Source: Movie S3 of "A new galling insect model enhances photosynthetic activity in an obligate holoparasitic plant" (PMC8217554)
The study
The authors set up a laboratory system for the weevil Smicronyx madaranus, which forms galls on shoots of field dodder (Cuscuta campestris), a parasitic plant. They describe adult and larval behaviour, gall growth, gall tissue structure and physiology.

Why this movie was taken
It is part of the description of the larva's life inside the gall. A mid-stage gall was partly pierced with forceps so that the larva living in the central cavity could be seen, and filmed with a digital camera (Olympus TG-3) on a stereomicroscope (Leica M165 C). Single view, ordinary colour video; no stain or fluorescent marker is described, so the colours are those of the specimen under the lighting used. No treatment comparison. No scale bar or clock is visible in the first and last frames; playback speed and real duration are not stated. About half of the file's frames are duplicates. Whether this gall came from the laboratory or the field is not stated.

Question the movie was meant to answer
What does the larva do inside the gall, and how does it interact with the surrounding tissue?

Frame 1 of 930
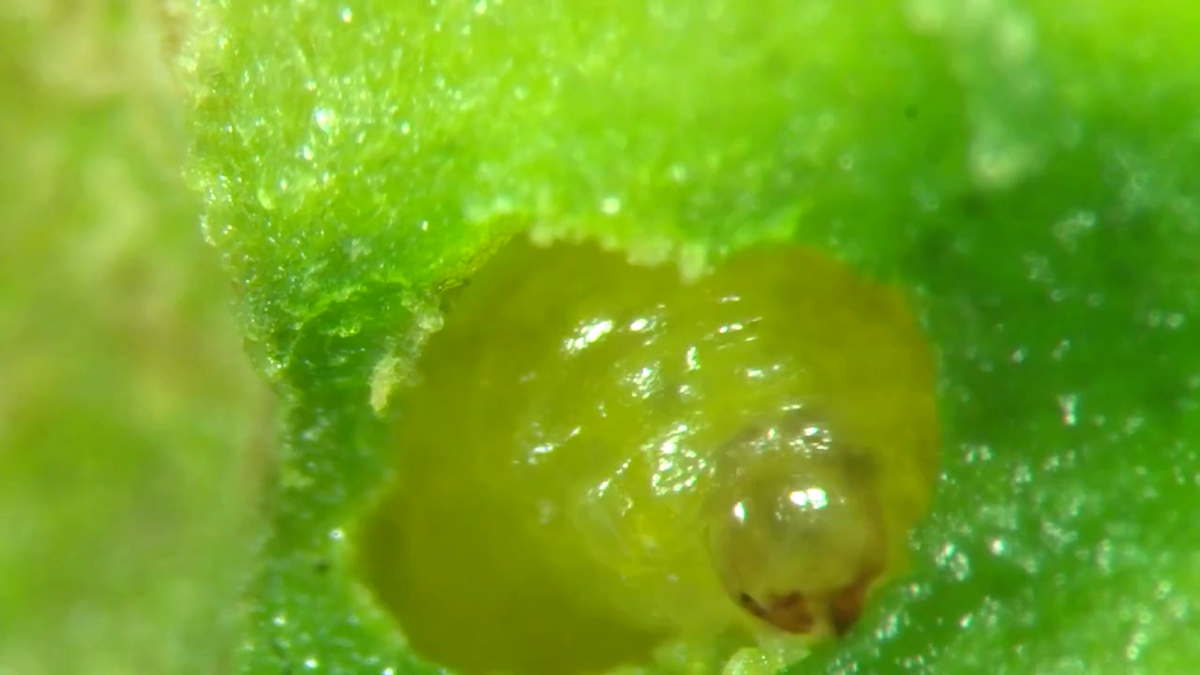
The larva lies in the chamber it occupies inside the gall, with its mouthparts at the chamber's edge, in position to feed on the surrounding plant tissue. It is a legless weevil grub: a soft body that nearly fills the opening, thrown into glistening cuticular folds, and a rounded, translucent head capsule. The darker, hardened parts at the front of the head are the mouth region, probably including the mandibles, and they sit beside pale, moist tissue at the rim. Weevil larvae generally move by squeezing haemolymph along the body with wall muscles, while closer muscles filling much of the head drive the biting mandibles.

The gall is dodder shoot tissue redirected into a swollen organ that shelters the insect and probably feeds it. Its thick wall looks rich in chlorophyll, notable because field dodder normally has little and draws most of its carbon from its host. The body's tint may come from gut contents or fat body seen through the thin cuticle.

Piercing the gall has broken this enclosure, so the movie asks what the larva does to its wall, though exposure and light may alter its behaviour. The larva appears intact and turgid; one frame cannot show whether it is biting, swallowing or resting.

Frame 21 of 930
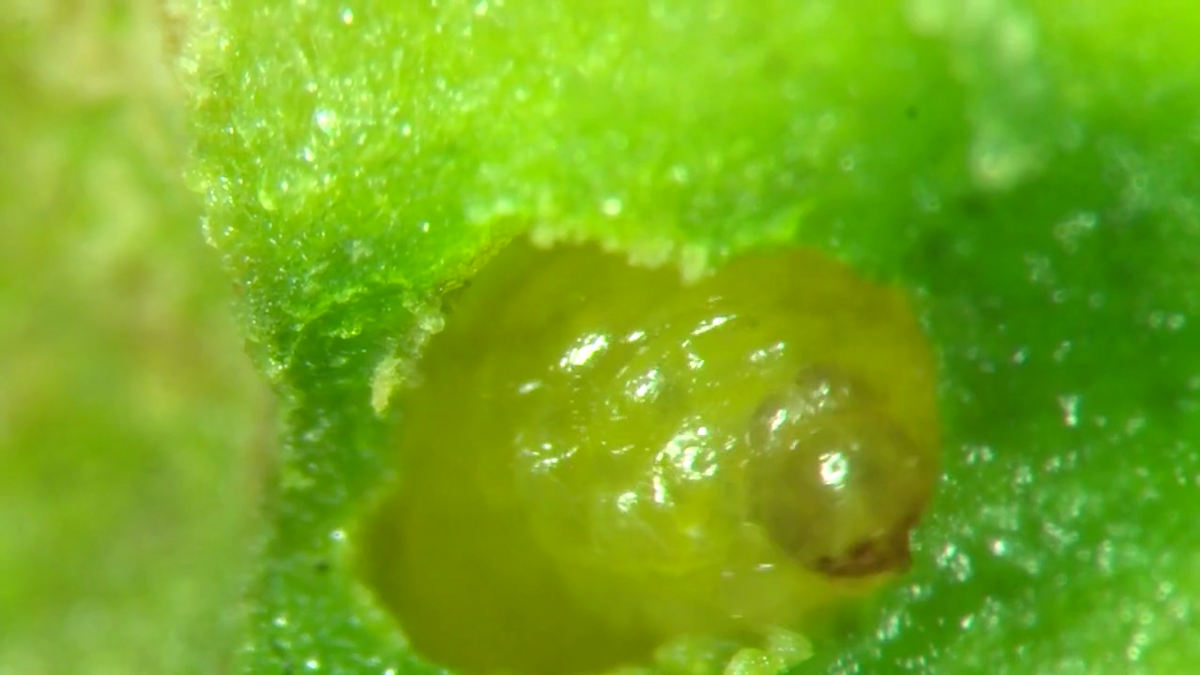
The larva is alive and working its mouthparts against the gall wall, then shifting to a new spot. At first its head stays at the pale, moist tissue while two brown, tapering jaws, parted at the start, draw together into a point and then part again. Some of that closure comes from the face rolling aside, but the reopening shows a hinged pair, so these are the mandibles and the movement fits a bite or probing stroke by the jaw muscles. Late in the interval, the head lifts off with the jaws still open and swings quickly along the chamber edge, bringing the mouthparts to a neighbouring part of the wall.

The folds just behind the head shift and bunch while the rest of the body barely moves, so the larva seems to use its trunk as an anchor and steer its head with muscles of the neck and thorax, probably helped by haemolymph pressure. Such turning would let a legless grub graze different parts of its chamber without crawling. No tissue is clearly removed or swallowed, so this could also be searching, or a reaction to exposure.

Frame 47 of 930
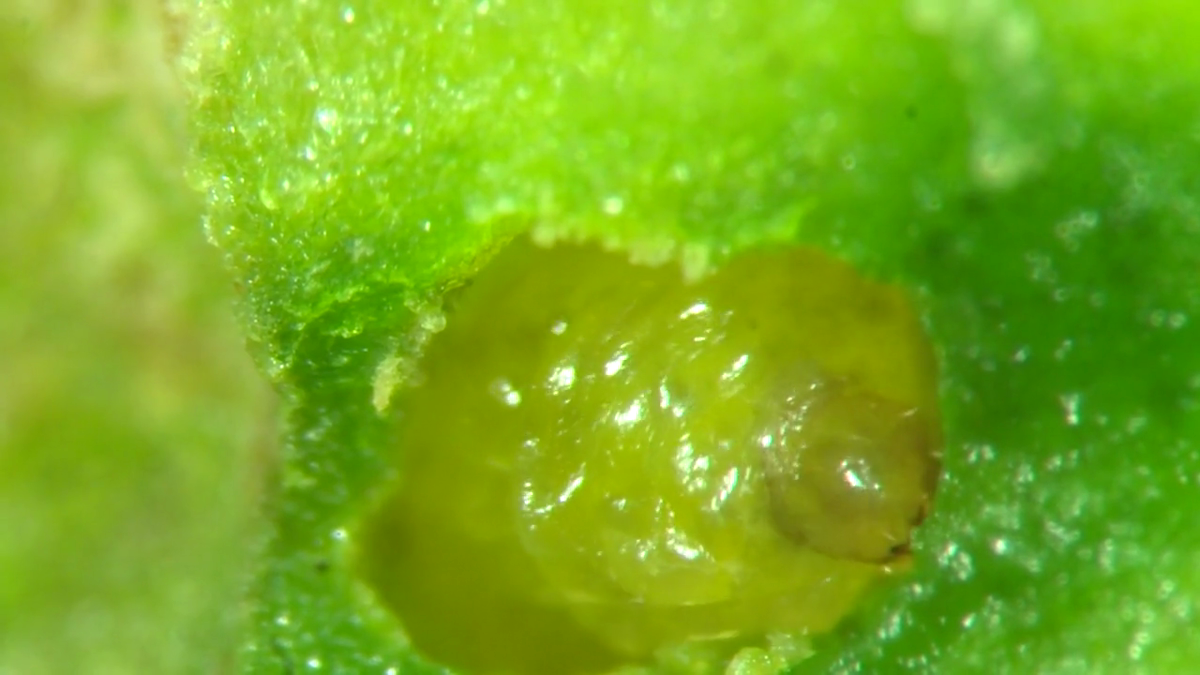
The larva keeps its mouthparts on the same stretch of gall wall and turns its face further into it, which fits sustained feeding or probing better than a broad search. At first the head makes only small adjustments, with the dark mouth tips held at the rim. It then tilts quickly, so that the mouthparts swing outward toward the wall and most of their dark edge is hidden from view by the end.

The trunk then joins in: folds well behind the head shift and regroup, so the body is not just the passive anchor I suggested earlier. Body-wall muscles are probably shortening some segments and pushing haemolymph forward, bracing the grub against its close-fitting chamber and pressing the head onto the tissue. The wall shows no visible loss, and with the jaws partly hidden, biting and swallowing remain unproven; repositioning after exposure is still possible.

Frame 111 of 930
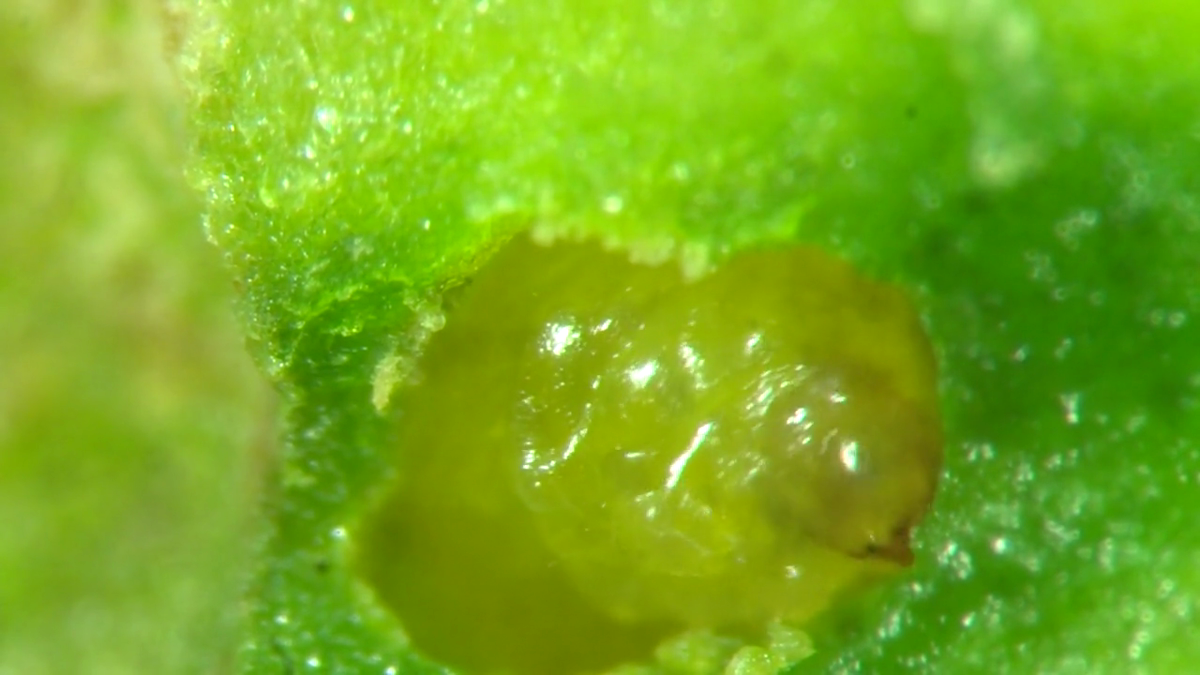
The larva keeps working the same stretch of gall wall, now rocking its head against it again and again with the front of the trunk taking part. The head first pushes further toward the rim until the mouthparts are almost hidden, then rolls back to show the dark tips. It sinks out of sight a second time and returns, ending with the tips drawn into a point on nearly the same spot. These repeated returns favour biting or scraping over a search for a new site.

Meanwhile the thoracic folds advance over the back of the head capsule, blurring its once-sharp outline, and small creases behind it merge into one long furrow. Body-wall muscles are probably shortening these segments and driving haemolymph forward, so that the head is pressed onto the tissue while the hind trunk braces. More pale, crumbly tissue shows at the lower rim, probably because the body shifted away from it. The wall at the mouthparts keeps its outline, so ingestion remains unproven.

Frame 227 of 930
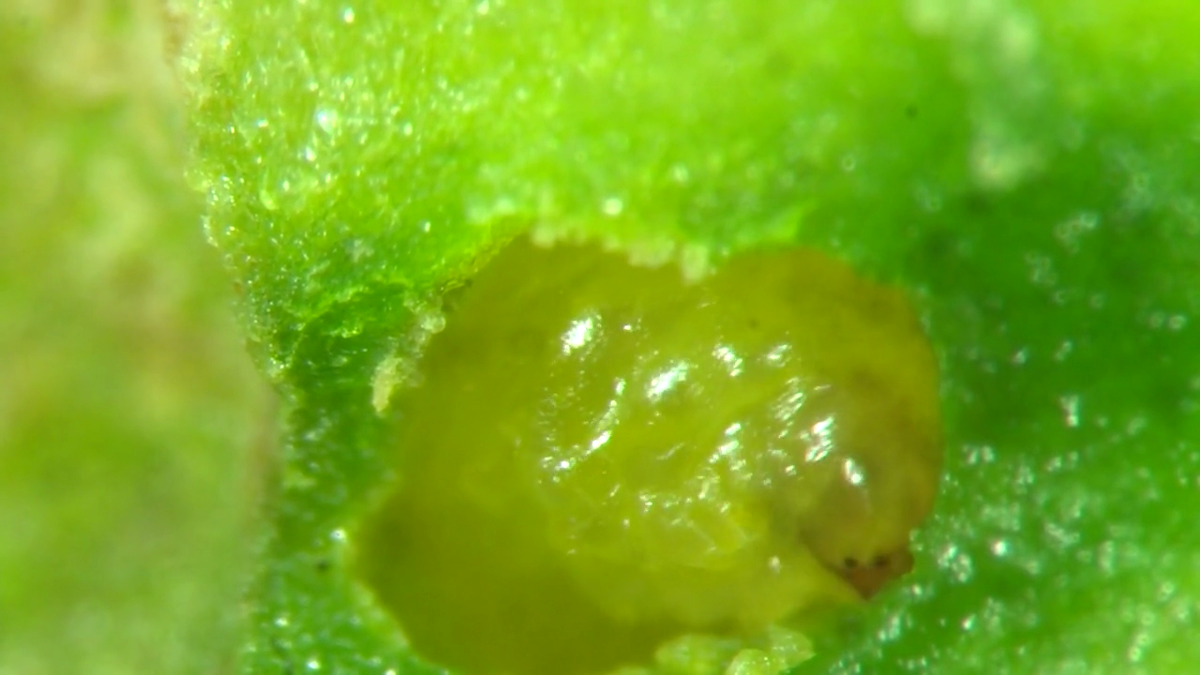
The larva is repeating its head stroke on a short stretch of gall wall, which fits rhythmic biting or scraping better than a single repositioning. Its mouthparts alternate between a flatter, partly hidden edge and a projecting dark point. By the end, the head has rolled its face further into view and brought that point slightly along the rim, toward the pale, crumbly tissue. Two dark spots now show at the base of the point, possibly the hardened mandible hinges, although larval eyespots could look similar.

The long furrow behind the head breaks into small creases and re-forms more than once, so it is not the steady brace my last note implied. Trunk muscles are probably contracting and relaxing with the head strokes, shifting haemolymph to push and withdraw the head. The folds further back also rock, with a slight net advance toward the head. The wall keeps its outline and no fragment visibly enters the mouth, so swallowing remains unproven.

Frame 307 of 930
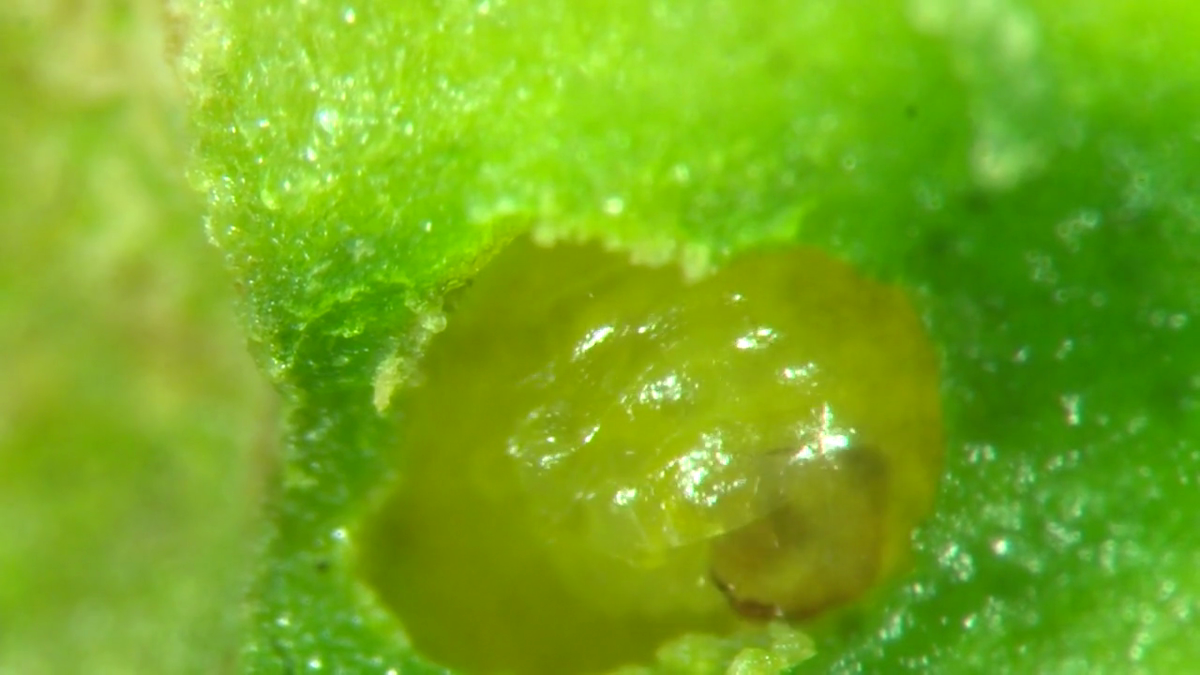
The larva now leaves the short stretch of wall it was working and carries its mouthparts along the rim toward the pale, crumbly tissue, so its grazing looks like bouts at one site joined by shifts to the next. It first makes a few more small strokes in place, and the projecting dark point flattens into a broad edge. The head then slides sideways, abruptly at first and slowing as it arrives, finishing with its face turned back toward the trunk side and most of the capsule exposed beneath a thin thoracic fold.

The long furrow behind the head re-forms just before this swing and breaks up as it proceeds, and folds further back shift too. Muscles on one side of the neck and front trunk are probably shortening to bend the grub within its chamber.

The vacated rim shows no obvious bite mark, so any feeding there was slight, or the strokes were probing; disturbance by light or opening remains possible.

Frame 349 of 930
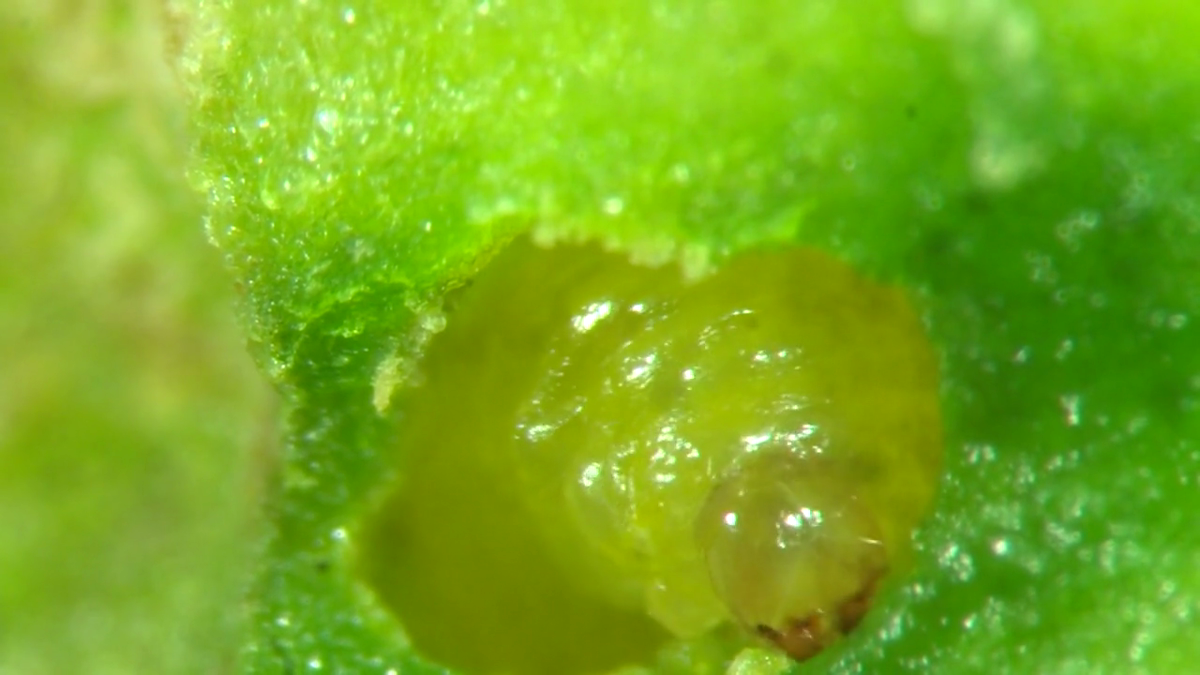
The larva brings its opened jaws down over a pale tag of torn wall tissue and closes them there, so the sideways shift I described last was the approach to a bite. One jaw first touches the tip of the tag and the head draws back slightly. The capsule then slips from beneath the thin thoracic fold, appearing as a clear dome, and reaches out again with two brown mandibles parted on either side of the tag. Haemolymph squeezed forward by the trunk probably drives this extension, with neck muscles aiming it.

The jaws hold astride the tag, then draw together over it until little of it is visible, and by the end the face turns outward with the jaws still down on the tissue. This fits gripping and biting. Beside the head, the thorax bulges and gathers into lengthwise creases, suggesting shortening on that side.

This is the clearest contact so far between jaws and plant tissue, and it deforms the tag. Whether any piece is cut off or swallowed cannot be seen.

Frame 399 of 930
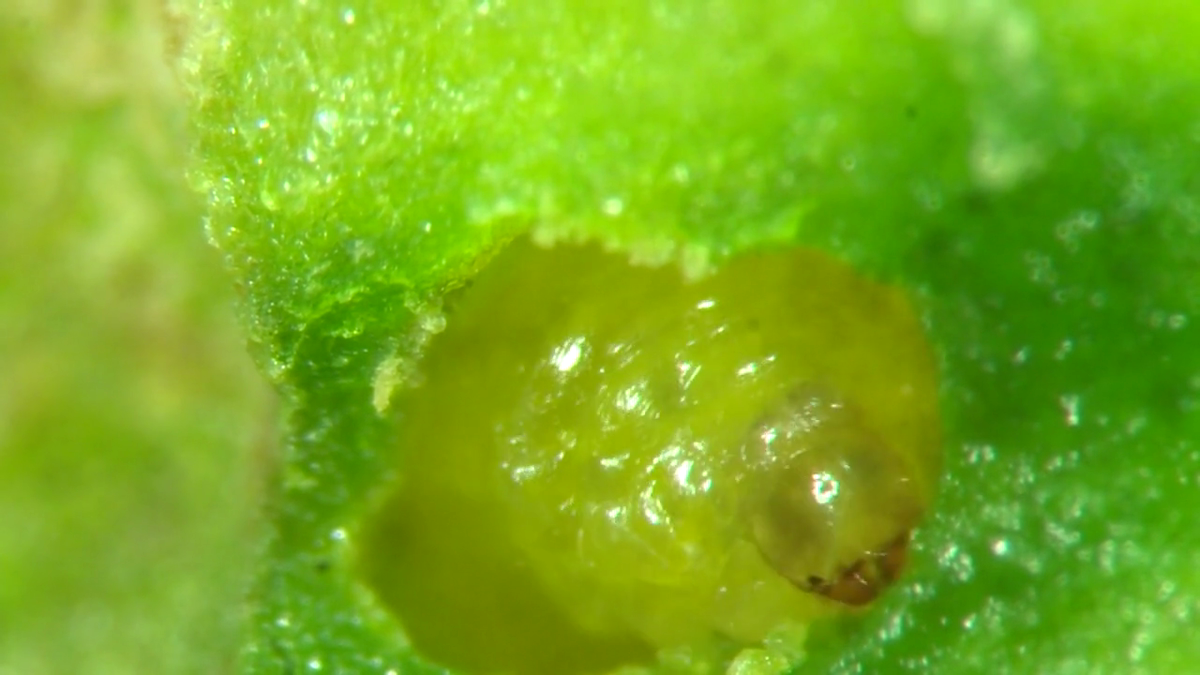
The larva takes the pale tissue between its spread mandibles and drags it up out of the rim, then lets go and returns to the intact wall. It rolls its face toward the trunk side, exposing both brown jaws, which part widely with a tuft of pale tissue held between them. As the head draws back, the tuft is pulled up and stretched from the rim toward the mouth, and the jaws close and slide off it. The tag, which had lain low and pointed outward, now stands upright. Its base holds, so it is attached wall tissue, probably torn when the gall was opened.

The jaws stay beside its tip through some small strokes, and then the head swings away to the rim beside it. Retractor muscles probably pull the capsule in as the thoracic fold slides over its back, and the bulge beside the head smooths out. Shadowy patches inside the capsule could be jaw muscles seen through thin cuticle.

This is direct evidence that the jaws grip and tear at gall tissue. Most of the tag remains, and the change in its posture hides whether a piece was lost, so swallowing is still not visible.

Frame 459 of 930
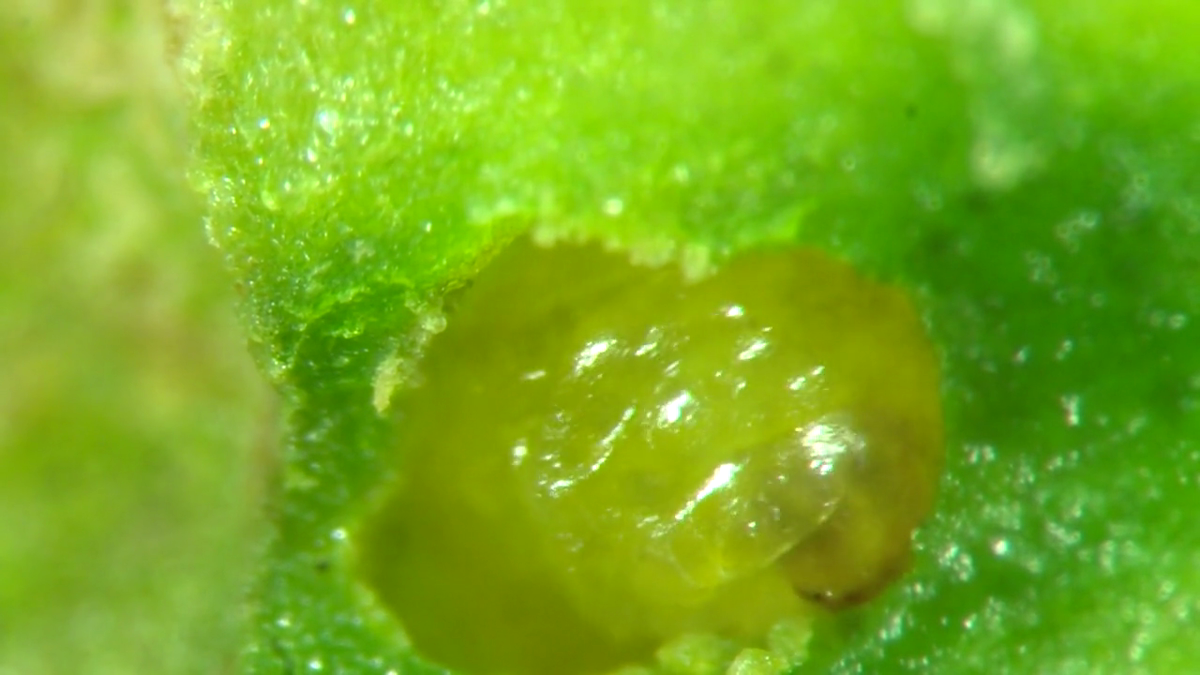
The larva bites or scrapes at the rim again, then draws its thorax forward over its head while the jaws stay close to the same wall. During the first half, both mandibles are in view, the outer one lodged against the rim and the nearer one beside it, and the gap between them narrows and widens again with only small head movements. This is a working bout at the site it had just reached. The face then turns down toward the wall, and a clear thoracic fold slides quickly over the capsule, leaving little more than the dark mouth edge and front of the head exposed.

Because the mouthparts barely shift, the trunk probably advances over a braced head rather than simply retracting it. The long furrow behind the head re-forms as the trunk folds move headward, which fits shortening segments and haemolymph swelling the front fold. This could press the jaws into tissue, although tucking away from light is also possible.

The tag left behind persists, and the rim shows no clear new loss, so ingestion remains unproven.

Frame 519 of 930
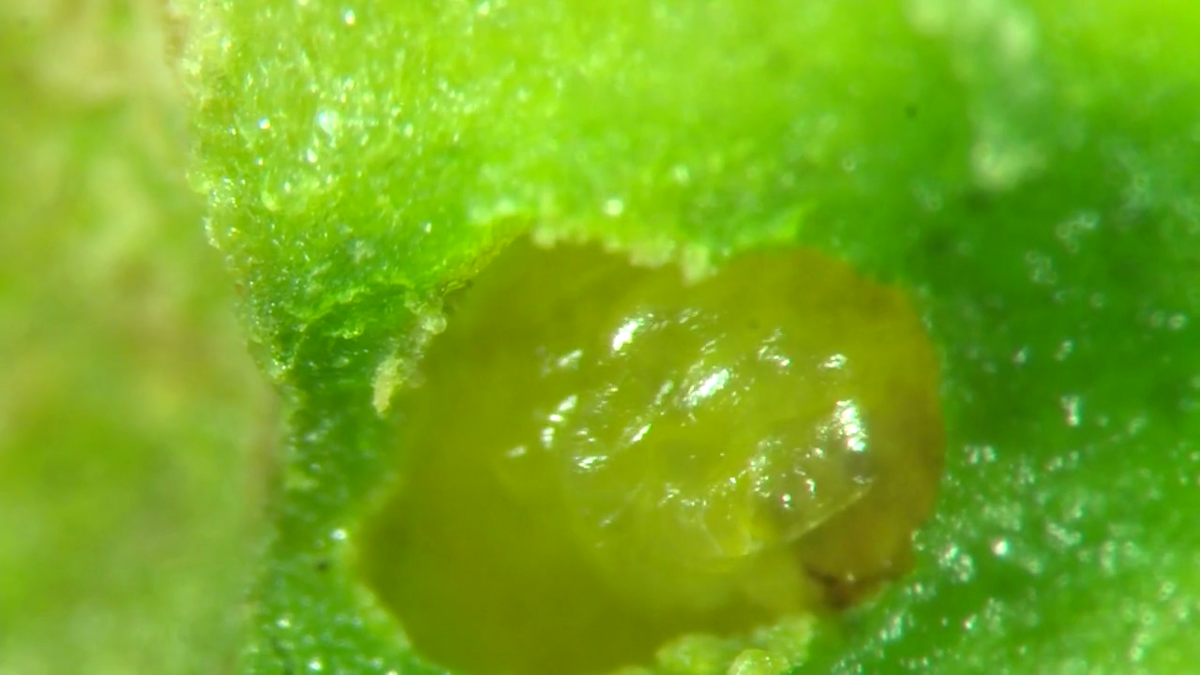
The larva keeps making small jaw strokes while its thorax stays drawn over the head, so the hooded posture looks more like part of the working stroke than the withdrawal from light I allowed for last time. It does not stay at quite one spot: the dark mouth edge first slides down until it meets the tip of the pale tag, then moves back along the rim by about a quarter of a head width and sinks almost out of sight. At the end the face rolls toward view, showing more of the dark mouthparts beside the wall.

The long furrow behind the head breaks up, re-forms, then breaks into small creases, which supports repeated contraction and relaxation of the front trunk. The largest body movement comes last: folds across the trunk shift headward together, and the clear thoracic fold reaches further over the capsule. Body-wall muscles are probably bringing the trunk up behind a head held at the tissue, with haemolymph filling the front folds.

The tag remains and the rim shows no clear new loss, so these strokes remove little visible tissue; scraping or fluid uptake would both fit.

